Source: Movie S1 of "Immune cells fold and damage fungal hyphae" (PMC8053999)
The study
The authors film cultured macrophages of several kinds together with the fungus Candida albicans, which can grow as round yeast cells or as long filaments (hyphae), and study how the immune cells interact with the hyphae and what this depends on.

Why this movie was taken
It is part of the basic description, one of a set using different macrophage types. Here the macrophages are bone marrow-derived macrophages (BMDMs) from mice, given live yeast cells of the wild-type C. albicans clinical isolate SC5314 (3 fungal cells per macrophage). Some yeast cells form hyphae in culture or after uptake. Single grey transmitted-light panel; no fluorescent marker, and cell wall stains were deliberately avoided because they disturb immune recognition. The movie represents about 360 min. The methods give 2 min between images, but the file has 130 frames, so the exact frame interval is unsure. No clock or scale bar is visible in the frames supplied.

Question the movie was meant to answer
How do macrophages and live C. albicans behave towards each other over several hours, and what happens to the hyphae?

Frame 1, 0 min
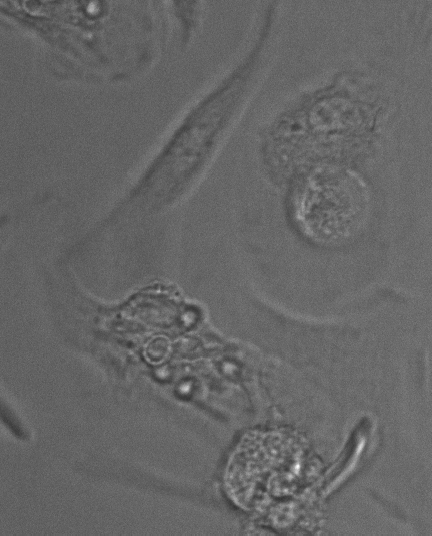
Macrophages are meeting a fungus that can outgrow them. Bone marrow-derived macrophages are adherent phagocytes: receptors such as Dectin-1 bind fungal wall glucans, actin pushes membrane around the particle, and the resulting phagosome acidifies and fuses with lysosomes. Candida albicans counters by switching from yeast to hypha, a stiff, walled tube extending at its tip that, in other work, can stretch or pierce the phagosome and the cell. The film asks what a macrophage does with a filament it may be unable to enclose fully.

The encounter is already under way. A rounded, granular macrophage low in the field holds or grips the base of a thick, slightly curved filament, very probably a hypha, whose free end projects well beyond the cell body. Contrast comes only from refraction, so whether its base lies in a phagosome or under the cell is unresolved. The neighbouring spread macrophage contains several round, refractile bodies, probably ingested yeast, though some could be vacuoles. Other macrophages differ in state: one is stretched into a spindle with long processes, as is common for adherent BMDMs, and another, thinly spread, touches a rounded, granular cell that could be poorly attached, preparing to divide or dying; one frame cannot tell.

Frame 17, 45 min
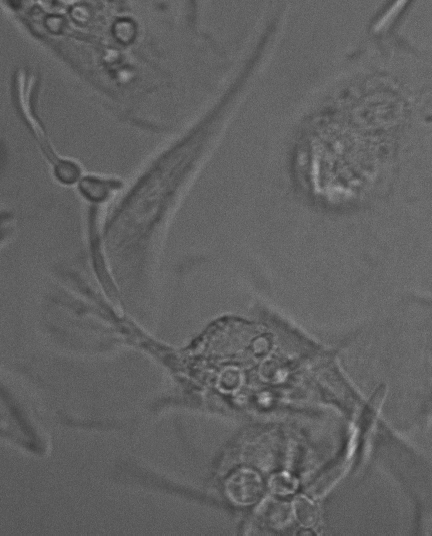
The fungus is still elongating while the macrophages redistribute around it. The filament gripped by the rounded macrophage advances its free tip, presumably by secreting new wall there. Between about 14 and 31 min that macrophage loses its dense granularity and becomes pale, with large round bodies now showing and a faint balloon of membrane beside it. This looks like swelling and lytic death, which hyphae provoke in other work through candidalysin and inflammasome-driven pyroptosis, but flattening or a focus change is not excluded.

Its neighbour spreads a thin sheet toward the same hypha, reaching it by about 36 min; by 45 min a taut edge crosses the filament, suggesting actin-driven protrusion and adhesion. Its round cargo shows no clear germ tubes, so filamentation inside it may be restrained.

A joined pair of germinated yeast appears between 22 and 31 min, too abruptly to have grown there, so it probably drifted in. One hyphal tip now touches this macrophage's opposite process, giving it fungal contacts at both ends.

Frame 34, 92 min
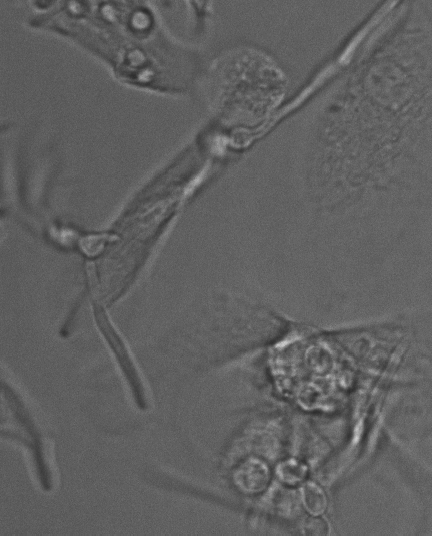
The spindle-shaped macrophage has become the main hypha-handling cell, capturing filaments by small adhesive contacts. By about 50 min a broad, very thin sheet, most likely its lamella, surrounds the first pair's lower hypha, and is no longer evident by 84 min. A second germinated pair drifts in by 61 min with one hyphal tip against this cell. By 75 min the pair has pivoted about that contact, and by 84 min the hypha lies along the cell's long axis, consistent with receptor-bound tethering and perhaps actomyosin pulling, though currents could have swung it. Whether it is internalised is unclear. As the pair swings past the thin upper right macrophage, its yeast bodies sweep along the rounded granular cell there, which detaches at 81–84 min and arrives beside the spindle cell with a large clear bleb. Such passive transport suggests a dying or dead cell.

The yeast-laden neighbour drops its contact with the first pair, so that touch was transient, rounds up and spreads over the other hypha, reaching its tip by 92 min. Its cargo still shows no clear germ tubes, while both projecting hyphae keep lengthening: contact has not stopped growth. The pale macrophage stays inert, strengthening the case for death.

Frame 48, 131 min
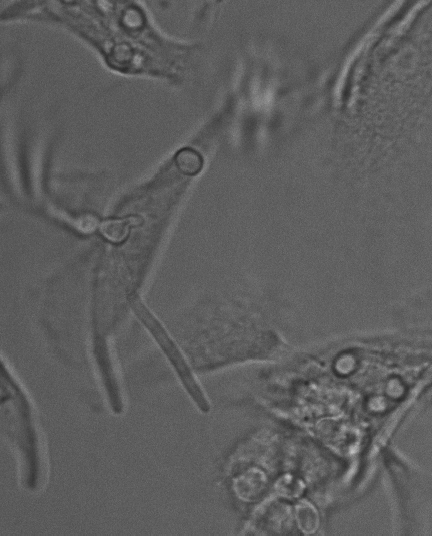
The spindle-shaped macrophage now holds one hypha of the second germinated pair along its whole length and begins to bend it. The pair parts between 92 and 95 min. The partner and the ballooned cell lift out of focus, still linked by a faint strand toward the upper right hyphae, while a round yeast stays at this cell's upper pole. This yeast is very probably the mother cell of the axial hypha, whose tip shows at the opposite pole. Between 126 and 131 min the yeast moves toward the cell body while that tip slides out, too far in 5 min for tip growth. Their spacing stays almost constant, as expected for two ends of one filament moved through or beneath the cell by actomyosin. From 128 min a kink appears about three yeast diameters from the mother cell and tightens to roughly 140° by 131 min, so the macrophage is now probably loading the hypha in bending. A thin membrane web between the two lower filaments from about 112 min suggests continuing attempts at wrapping.

The yeast-laden macrophage flattens from about 112 min, and three round bodies separate from its granular centre, still without clear germ tubes. Its thin lamella now appears to meet the first pair's hypha, which has lengthened modestly, so two macrophages may share it.

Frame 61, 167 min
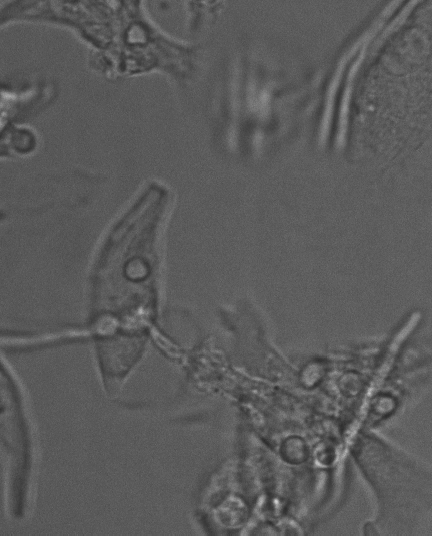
The spindle-shaped macrophage folds its hypha almost double. The elbow that began near 128 min rises to form the cell's new upper pole, while the mother yeast is carried round on its short arm from the old pole to mid-cell. The angle closes from about 125° at 137 min to 55° at 151 min and 25° at 156 min. Both arms keep nearly constant length, so the filament is hinging at one place, not sliding or growing. The yeast bulges from the cell edge until about 151 min, and by 156 min lies within the outline. The force is probably actomyosin acting through wall receptors; in other work, actin around hypha-containing phagosomes drives such folding, which helps complete engulfment (PMC10581180). Here neither actin nor the phagosome is visible, so enclosure is likely but unproven.

Meanwhile the yeast-laden macrophage takes hold of the first pair's hypha, a separate filament crossing both cells. Its free tip swings onto this macrophage's lamella, and by 156 min granular cytoplasm hides its distal part and then advances toward the pair. The pair shifts toward that cell, most clearly at 162–167 min, consistent with traction. The older hypha from the pale macrophage swings across the same cell's far end, its tip in view from about 165 min.

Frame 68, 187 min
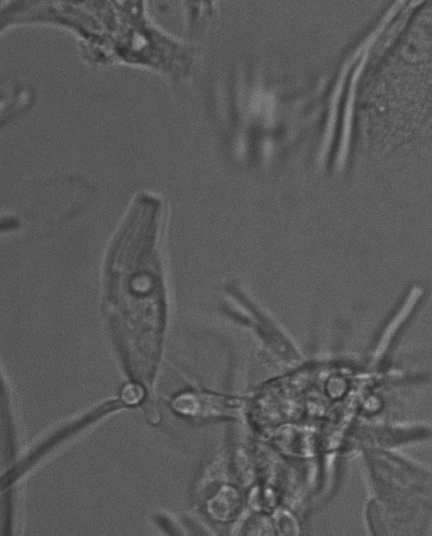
The yeast-laden macrophage wins part of the contested fungus: its pulling appears to separate the first germinated pair. From 167 to 173 min its sheet-like lamella and scattered round cargo gather into a compact, granular body, leaving a taut arm along the captured hypha, as expected of actomyosin contraction on an adhered load. The pair is drawn along the spindle-shaped macrophage to its lower pole, and the partner's free hypha swings round.

Between 181 and 184 min the two yeast bodies part abruptly. One stays at the spindle cell's pole with its hypha; the other recoils with the arm, suggesting stored tension released when a wall junction or simple adhesion gave way. A faint strand still links the macrophages, probably a membrane tether. A second rod appears low on the captor's far side at 184 min, perhaps the captured hypha pushed through, though a cell process could look similar. It is distinct from the pale macrophage's older hypha, which crosses the captor's far end.

The spindle cell keeps its own hypha folded: two arms lie side by side below a blunt upper pole, the mother yeast ends the short arm, and the long arm's tip probably forms the round-ended finger at the lower pole from 173 min.

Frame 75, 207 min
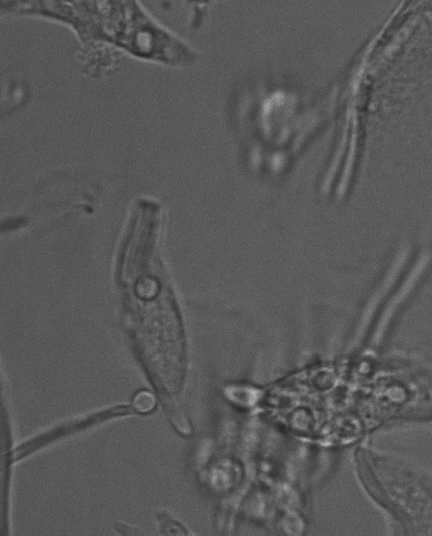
The yeast-laden macrophage is now consolidating its catch, drawing the captured yeast body toward itself. The arm holding that yeast shortens steadily until, at 207 min, the yeast sits almost against the main body, as expected if actomyosin keeps reeling in a receptor-bound wall. The filament behind it must be sliding into, under or past the cell. The lower rod on the far side merges with the cell's tapering edge by about 198 min, so whether it was the captured hypha remains open. The upper rod is the pale macrophage's older hypha; it blurs into two edges as it tilts.

The macrophage also loses its upper process, quickly between 193 and 195 min, leaving a short spike that is gone by 201 min. Whether a hypha was drawn in or only membrane retracted is unclear. Its round cargo becomes more distinct, still without clear germ tubes.

The spindle-shaped macrophage keeps its hypha bent double. From about 187–193 min the long arm shows a square end level with the mother yeast, with a differently contrasted stretch beyond it. This could be a break in the wall, a kink or a septum. The finger carrying the hypha's tip extends past the remaining germinated yeast, which stays at the cell's flank.

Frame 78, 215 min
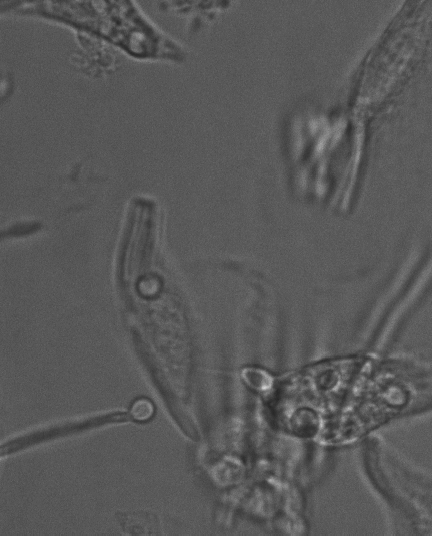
The yeast-laden macrophage has nearly finished reeling in its captured yeast body, which now sits against its shoulder and has tilted upward. This looks like a load pressed against the cortex but not enclosed. The straight line crossing the granular body at 215 min runs in register with the upper far-side rod and with the pale macrophage's older hypha below, so it is best read as that hypha passing over or beneath the cell. The captured hypha itself is hidden. The fine strand from the yeast toward the spindle-shaped macrophage persists, supporting a membrane tether.

The spindle cell lengthens its lower process, probably with the long arm of its folded hypha inside, while a gap opens beside the germinated yeast, so that contact appears lost. Mother yeast and elbow keep their spacing, so the fold is held.

Near the upper macrophage, an out-of-focus cluster linked by a strand moves toward its projecting hypha, fastest after 212 min. It is the ballooned cell that lifted away with the second pair's partner. Active hauling is plausible, but passive swinging would look similar.

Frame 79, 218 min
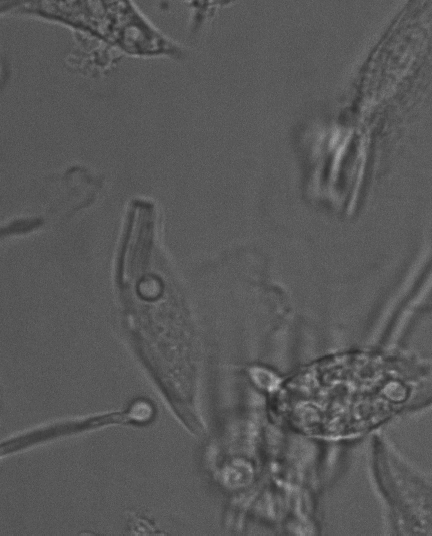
The yeast-laden macrophage contracts further into a smooth oval, carrying its captured yeast along. Its near edge draws back from the spindle-shaped cell and the yeast follows without being engulfed, so the wall adhesion is still bearing load, probably through cortical actomyosin. The fine strand toward the spindle cell remains, lengthening slightly if anything, as a membrane tether could.

Inside the oval, most round cargo loses its crisp outline while one body at the far end stays sharp. With so little time elapsed, cell thickening or cargo moving out of focus is likelier than digestion. The line of the older hypha is no longer traceable across the cell, probably for the same reason, though its tip still projects beyond.

Near the upper macrophage, the out-of-focus cluster now overlaps the projecting hypha, continuing its approach; hauling and passive swinging remain indistinguishable. The spindle cell keeps its hypha folded, with the germinated yeast still separate.

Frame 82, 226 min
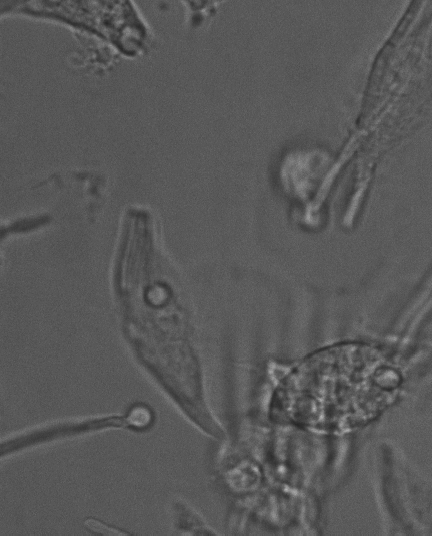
The yeast-laden macrophage is drawing its captured yeast in against its own body and may be starting to cover it. The exposed part of the yeast shrinks to a small triangular cap while the cell's edge comes to cross it, and the cell shortens further. Actin-driven wrapping would look like this, but so would a yeast slipping over or under the cortex. The fine strand toward the spindle-shaped cell fades but is still detectable.

The out-of-focus cluster near the upper right macrophage resolves by 226 min into a rounded cell beside a yeast at the end of a filament that emerges next to the projecting hypha. This is very probably the second pair's partner yeast on its own hypha, with the ballooned cell still attached. This favours tethering at the macrophage, without proving active pulling.

The upper left macrophage retracts its pointed tail, leaving a round body, possibly yeast, at its blunt end. The spindle cell extends its lower process along the long arm of its folded hypha; mother yeast and elbow shift together, so the fold does not open.

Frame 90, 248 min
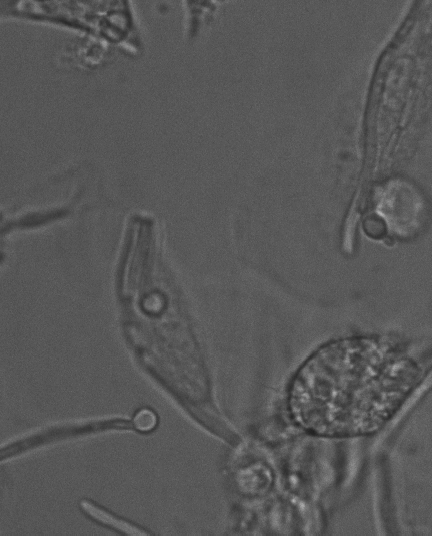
The yeast-laden macrophage has drawn its captured yeast out of view, completing a manoeuvre that began with the tug on the pair. The remaining cap shrinks to a small bead by 234 min and is gone from the shoulder by 237 min, consistent with actin-driven engulfment, though slipping above or below the cell remains possible. The captured hypha was about 1.6 times as long as this rounded cell when last fully exposed. If it now lies inside, it must be bent, broken or steeply tilted. The macrophage draws away from the spindle-shaped cell, leaving a thin granular trail that is probably adherent membrane. It also slides off the pale macrophage's older hypha, which by 248 min runs entirely outside its outline.

The spindle cell still holds its folded hypha, with the square end and a beaded stretch beyond it clearer along its outer edge.

Beside the upper right macrophage, the partner yeast sweeps across the projecting hypha to its other side and comes crisply into focus against the attached rounded cell. That arc suggests pivoting about an attachment, with the driving force unclear.

The upper left macrophage shows a short rod beyond its round body by 248 min, possibly a germ tube or an already formed hypha shifting into view.

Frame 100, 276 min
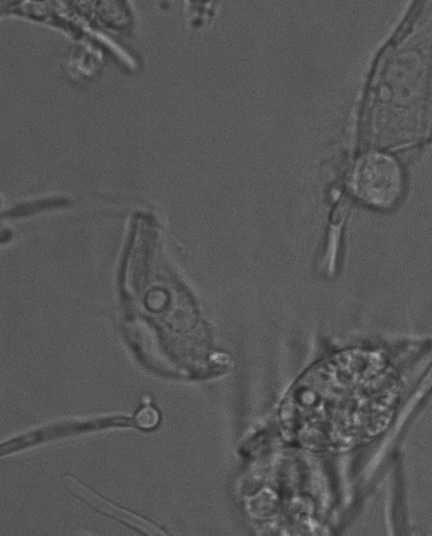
The spindle-shaped macrophage very probably bends its hypha a second time. Its lower process, with the long arm along its outer edge, reached the yeast-laden cell until about 271 min. At 273 min it has swung free into a hook, and by 276 min its end is curled up with a small refractile body, perhaps the tip tilted toward the viewer. The path from elbow to end keeps its length through the first swing while its total turn rises from about 75° to 125°, so a filament bending with the process explains this better than retraction of membrane alone. Release of the anchor plus actomyosin tension could supply the force. A clear crescent opens beside the square-ended joint, as expected if the hypha is hinged or broken there, though fracture is not proven. The first fold stays closed, with the mother yeast in place.

The yeast-laden macrophage pushes out a stubby process at that contact from about 254 min. A crisp round body emerges near its base by 271–276 min; it could be the captured yeast, now inside, or older cargo returning to focus.

Outside, the separated germinated yeast gains a small knob, a new bud or germ tube, from about 260 min, and a free hypha below advances steadily. The upper left macrophage's rod lengthens into a clear hypha. The partner yeast swings back across the projecting hypha by about 262 min.

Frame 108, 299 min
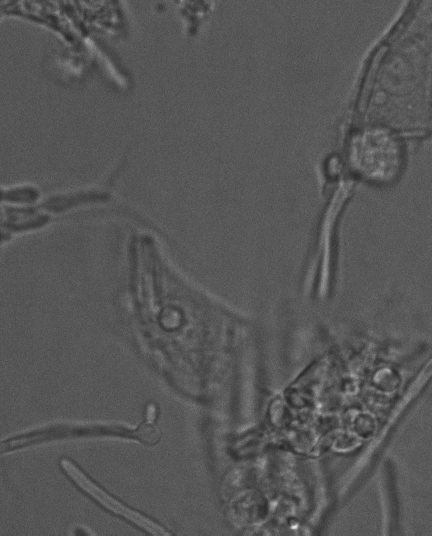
The spindle-shaped macrophage recovers from its lost anchor by spreading again while keeping its bent hypha. Its blunt, hooked lower pole persists until about 287 min, then gives way to a faint, broad sheet toward the yeast-laden cell by 290–299 min, as expected if actin-driven lamellar protrusion replaces the recoiled process. The hook is no longer traceable, so the far part of the hypha may have straightened, broken off or left focus. The first fold remains: two short rods run down from the upper pole, with the mother yeast beside their lower ends.

From that pole, a fine strand lengthens at 279–287 min, then tilts and links with a strand at the tip of an approaching hypha by 296–299 min. That hypha moves nearer together with the yeast bodies behind it, so this is mostly displacement, not growth. A thin membrane tether pulling it is plausible; drift is not excluded.

The yeast-laden macrophage's round cargo becomes distinct from about 290 min, bulging its lower edge by 296 min. Flattening or refocusing explains this more simply than fungal growth, though vacuole swelling is possible. No germ tubes are clear. Outside, the germinated yeast's knob elongates into a short rod, showing continued growth.

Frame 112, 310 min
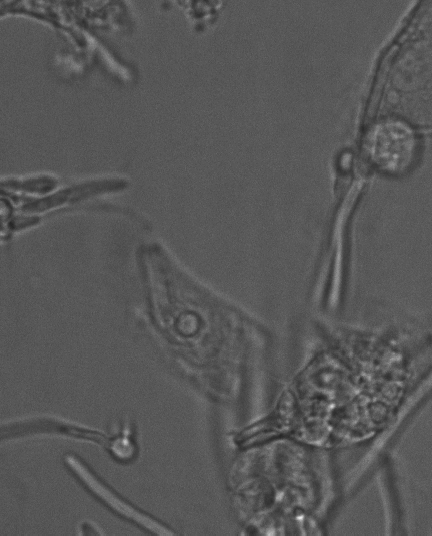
The yeast-laden macrophage's stubby process now looks like a membrane-covered hypha. From 301 min it sharpens into a blunt rod with two parallel, wall-like edges, and by 310 min an oval body lies at its base. My actin-driven explanation therefore looks incomplete: this could be part of the captured germinated hypha or filamentation inside the cell, though a folded membrane process is not excluded. The rod draws in until about 304–307 min, then juts out by roughly one yeast diameter within 3 min. That reversal suggests the macrophage is moving it, with little of the change due to tip growth. The round cargo shuffles without clear germ tubes.

The approaching hypha drifts away from the spindle-shaped cell's upper pole, and by 310 min the strand between them ends short of it, so the link has probably broken; pulling by a tether now has less support. The spindle cell keeps its lower sheet and its folded hypha, the mother yeast still held at the same distance from the elbow.

Outside, the separated germinated yeast rolls, tipping its short rod out of focus, so further growth cannot be judged.

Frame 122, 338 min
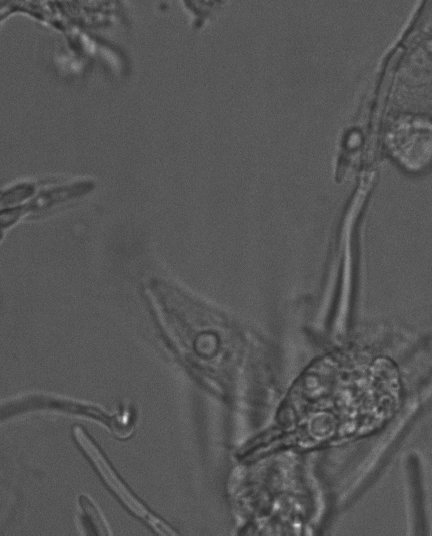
The yeast-laden macrophage now holds its protruding rod steadily, drawing itself into a teardrop around it. Its cortex becomes smooth by 315 min, while two parallel edges persist in the rod to 338 min with little clear lengthening. This favours a stiff, membrane-covered hypha over a transient actin protrusion, although full enclosure remains unproven. The oval body at its base is sharp again by 338 min. Other round cargo shifts without visible germ tubes, so intracellular filamentation still looks restrained.

The spindle-shaped macrophage shifts toward this neighbour: its upper pole, formed by the elbow of the folded hypha, and the mother yeast move together without changing their spacing. Contraction at the rear and adhesion through the lower sheet could carry the folded filament as one load. The long arm comes to lie as a nearly straight line along the cell's outer edge.

The rounded body beside the upper right macrophage moves partly onto or under that cell's end, mostly between 324 and 332 min. The partner yeast next to it now shows a short projection, perhaps a germ tube turning into view. The macrophage's projecting hypha reaches farther, and a free hypha advances below; growth is likely, but displacement may contribute.

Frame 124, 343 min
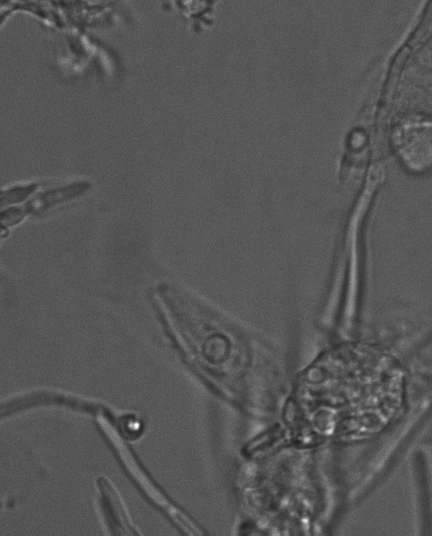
The yeast-laden macrophage is rounding up again and drawing its cytoplasm away from the protruding rod. The teardrop taper disappears within about 3 min, leaving a broad, granular body joined to the rod by a narrow base, as cortical actomyosin contraction would produce. The rod does not collapse with the retracting cytoplasm. It keeps its parallel edges and blunt tip without lengthening, which strengthens the case for a stiff fungal wall, though a close membrane sleeve may remain. The oval body at its base now bulges from the cell edge, and lobed cargo comes into view on the far side, without clear germ tubes.

The spindle-shaped macrophage continues creeping toward this neighbour, carrying its folded hypha and mother yeast.

Outside, two free hyphae jump sideways together before 340 min, then stop, with one tip landing against or across the hypha bearing the bright body. That is displacement, far too fast for growth, so part of the advance I credited to growth was probably movement too.

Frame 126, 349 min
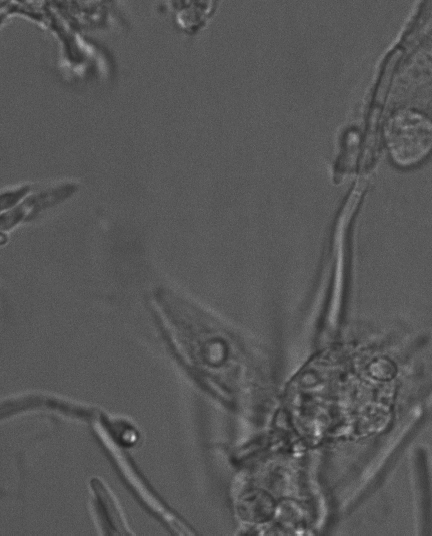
The macrophages hardly change over these minutes. The yeast-laden macrophage keeps its grip on the rod, which does not clearly lengthen. At 349 min this cell, the pale cell below, the free hyphae, the upper left macrophage and the hypha projecting from the upper right macrophage are all displaced in roughly the same direction, so the view itself probably moved and this is not evidence of crawling or traction. The spindle-shaped cell moves less in that direction, so relative to its surroundings it still creeps toward its neighbour, taking its folded hypha and mother yeast along.

Inside the yeast-laden macrophage, an oval body sharpens at the end opposite the rod as the large round body near the rod's base fades. Cargo shuffling is possible, but the mother yeast and the rod also change contrast, so a shift in focus probably explains much of this. None shows a clear germ tube.

The partner yeast beside the upper right macrophage keeps its tapered projection, possibly a germ tube, and the neighbouring rounded body is a smooth-edged, granular sphere. It is most likely the same cell that ballooned and was dragged about earlier, so it is probably no longer an active macrophage.

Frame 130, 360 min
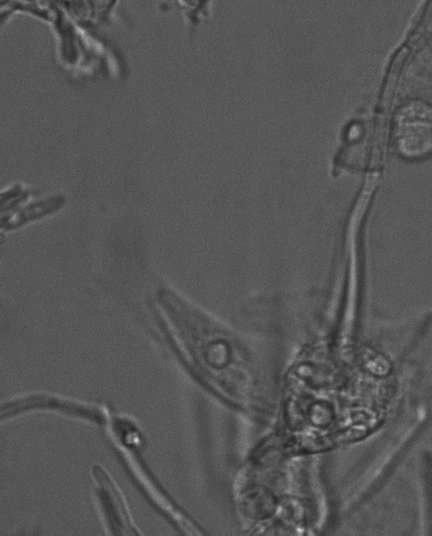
The yeast-laden macrophage ends the film still holding its fungal load. By 352–354 min its cytoplasm stretches back into a taper over the base of the rod, undoing the earlier withdrawal. By 360 min less of the rod shows and its tip has drawn slightly inward. The macrophage is probably still trying to cover or pull in a stiff hypha. Several round bodies sharpen inside it, some within wider outlines that could be phagosomes, and none has a clear germ tube; refocusing may contribute.

The upper right macrophage's projecting hypha now overlaps this cell's edge, a probable new contact, though depth is unresolved. The spindle-shaped cell also appears to reach it with a thin edge. It still holds the mother yeast at the same distance from the elbow as when it first bent the hypha.

Beside the upper right macrophage, the yeast's tapered projection now looks like the corner of a thin web spanning to the hypha, so my germ-tube reading is probably wrong. The nearby sphere keeps a transverse band, more likely a fold or internal debris than a mitotic plate, because this cell ballooned and was moved passively earlier.

Overall, these macrophages seize, fold, pull and partly cover hyphae; one folded hypha is probably broken, but none is clearly eliminated.

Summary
Macrophages bind Candida wall through surface receptors and, with actin and myosin, spread over it, pull it, bend it and try to enclose it. Hyphae resist because they are stiff, walled and lengthen at their tips. By 45 min one hypha-bearing macrophage had turned pale and inert, probably dead, while its yeast-laden neighbour spread over the same filament. From 61 to 92 min a spindle-shaped macrophage caught one hypha of a second germinated pair and came to hold it along its axis; that pair parted at 92–95 min. From 128 to 156 min this cell folded the hypha almost double, closing the angle from about 150° to 25° at one elbow while both arms kept their length. The long arm later showed a square-ended joint, probably a fracture or hinge, and bent again at 271–276 min. The elbow stayed closed to the end. Meanwhile the yeast-laden cell pulled on the first pair's hypha from about 151 min. That pair parted at 181–184 min, and the captured yeast was drawn in and vanished by 237 min, probably engulfed. From 301 min a stiff rod, probably a membrane-covered hypha, stuck out of this cell. Outside, a separated germinated yeast grew a new knob and rod (260–299 min).

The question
The movie answers it well for folding. A macrophage seizes a live hypha, aligns with it and bends it in two within about 30 min, so that a filament longer than the cell fits inside its outline; 128–156 min shows this best. Macrophages also share and pull hyphae (162–237 min). Contact did not stop growth early on (45–92 min), and fungus outside continued growing later. Fracture of the folded hypha is probable but not proven: the square-ended joint and its later hinging fit a break, but a septum or kink could look similar. The second captured hypha was about 1.6 times as long as the rounded cell that took it, so it too was probably bent, broken or tilted, out of sight. With one unlabelled plane, the movie cannot establish enclosure, fungal death, which receptors matter, or that actin and myosin supply the force.

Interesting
First, the hypha hinged at one place about three yeast diameters from its mother cell, and did not curve evenly. The weak point may be a septum or a site squeezed by an actin cuff. Confidence in the fold is high, in its cause low. In other work, actin rings around hypha-containing phagosomes drive folding (PMC10581180), and a stable actin cuff surrounds partly engulfed hyphae (PMC5897098). Imaging septa and macrophage actin together, with and without myosin II inhibition, would test this.

Second, the long arm developed a square-ended joint and later hinged there. Folding may damage the wall and stop that part growing. Confidence in fracture is moderate. A cytoplasmic fungal reporter and a viability dye would show leakage or death, and electron microscopy would show the wall.

Third, two germinated pairs came apart while held by macrophages, at 92–95 and 181–184 min, the second with visible recoil. Traction may separate fungal aggregates, spreading or dividing the load. I am fairly confident of tension in the second case, less so of a broken wall junction. Traction-force microscopy would test this.

